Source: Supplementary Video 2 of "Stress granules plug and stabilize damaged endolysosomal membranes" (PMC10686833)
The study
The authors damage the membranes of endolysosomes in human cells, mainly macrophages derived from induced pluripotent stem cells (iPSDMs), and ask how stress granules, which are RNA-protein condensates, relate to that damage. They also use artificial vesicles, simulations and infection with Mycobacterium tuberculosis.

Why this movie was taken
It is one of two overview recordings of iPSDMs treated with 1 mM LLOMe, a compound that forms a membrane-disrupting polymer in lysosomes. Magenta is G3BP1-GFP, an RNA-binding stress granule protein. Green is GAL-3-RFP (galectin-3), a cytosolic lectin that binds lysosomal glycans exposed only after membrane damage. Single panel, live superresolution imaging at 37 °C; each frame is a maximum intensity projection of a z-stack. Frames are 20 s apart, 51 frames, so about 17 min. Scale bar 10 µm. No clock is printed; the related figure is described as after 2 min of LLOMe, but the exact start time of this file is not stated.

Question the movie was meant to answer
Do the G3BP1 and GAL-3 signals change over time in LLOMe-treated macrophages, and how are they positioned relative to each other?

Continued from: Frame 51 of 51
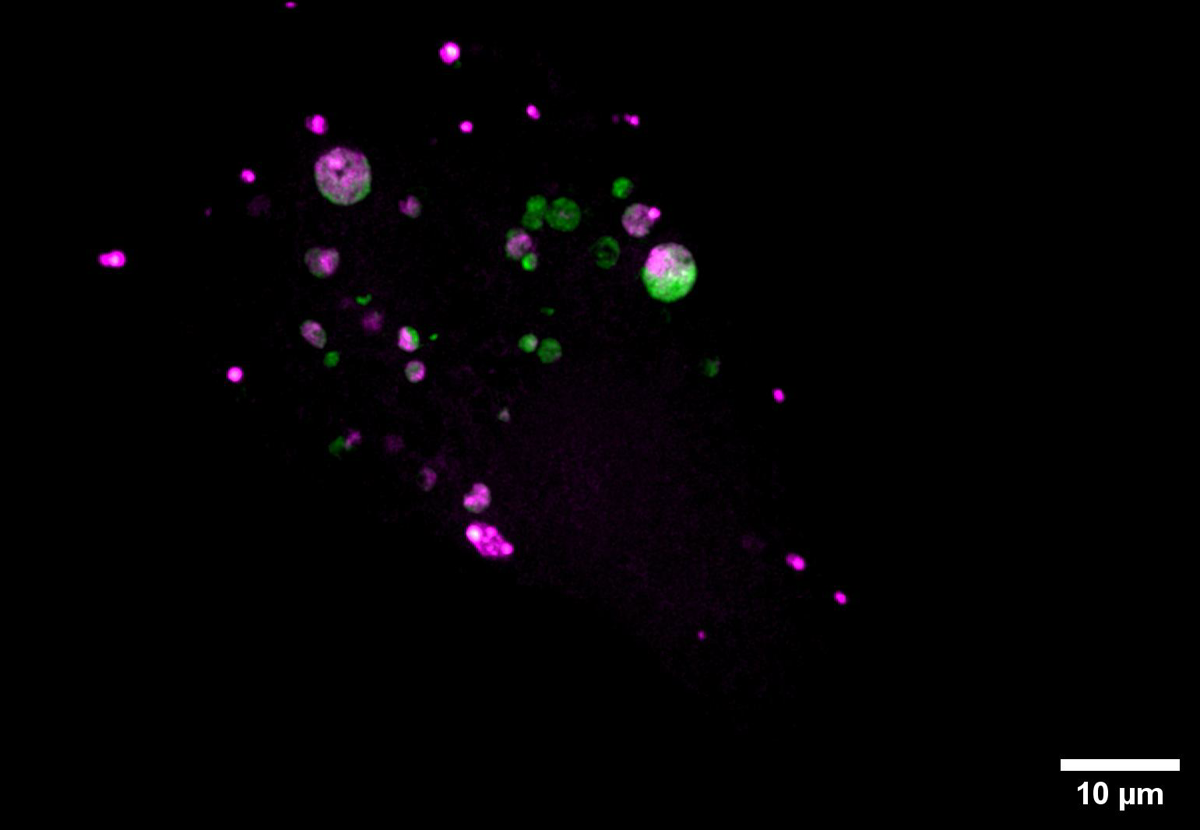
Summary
LLOMe damages endolysosomal membranes in this macrophage. Cytosolic galectin-3 binds the glycans this exposes, and G3BP1, which condenses with untranslated RNA, gathers at many of the same organelles. At the start, damage is sparse and several G3BP1 bodies already exist without obvious GAL-3. At about 2 min both proteins appear at one peripheral organelle about 5 µm across. GAL-3 spreads across it within about 40 s, while G3BP1 stays strongest on one side. From 4 to 11 min more organelles follow, most densely around 8 min, and several gain both signals within one 20 s step. New injuries then become rarer but continue to about 16 min. Established organelles mostly persist and often divide into G3BP1-rich and GAL-3-rich regions. From about 10.5 to 13.5 min the large organelle and other early-damaged ones lose half or more of their GAL-3, so G3BP1 comes to dominate there without advancing much. Beside the ring, by contrast, both proteins keep accumulating. Some organelles carry GAL-3 with little or no G3BP1. In the last two minutes two early organelles fade, probably by leaving the imaged depth; organelle clearance is not clearly seen.

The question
The movie answers partly. Both signals clearly change: one distinct GAL-3 spot and no pairing in frame 1 become many GAL-3-positive organelles, often with G3BP1, by frames 26 and 34. At these organelles the two overlap or adjoin, frequently on different sides (frames 34, 45 and 51). The association is selective: a GAL-3 ring lacks detectable G3BP1 from frame 26 to 51, and most older G3BP1 bodies lack obvious GAL-3. Order is mostly unresolved at 20 s sampling and is not uniform where it can be seen. Projection hides true contact and which side of the membrane G3BP1 occupies. With one cell and no untreated comparison, the movie cannot show that damage causes condensation, or what condensates do there.

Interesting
First, one organelle near the ring shows a compact G3BP1 spot with a trace of GAL-3 from about 7.3 min, then fills with GAL-3 by 11 min (frames 26 and 34); another at 14 min also shows G3BP1 well ahead of GAL-3 (frame 43). A third does the reverse, gaining G3BP1 20 to 40 s after GAL-3 (frames 30 and 32). G3BP1 may respond to small breaches before glycans become widely accessible; in other work an early damage sensor, TECPR1, also acts upstream of galectin (PMC10481663). Confidence is low to moderate; faster volumetric imaging with such a marker, or loss of acidity, would test it.

Second, GAL-3 dims over the whole large organelle while its G3BP1 stays nearly constant (frames 32 to 43). The ring, without G3BP1, loses a similar share, so displacement by a condensate is not required; resealing, lectin release, bleaching or depth could contribute. The change is clear but the cause is not; z-resolved imaging, a membrane marker, dextran and pH recovery would separate these.

Third, bright G3BP1 bodies predate most visible damage and mostly stay without obvious GAL-3, although one lies against an organelle that then ruptures and stays attached to it to the end (frames 26 to 51). They may be earlier stress granules, overexpression aggregates or G3BP1-GFP within vesicles. Their presence is certain, their identity is not; poly(A) RNA staining, cycloheximide, FRAP and endogenous G3BP1 in untreated cells would help.

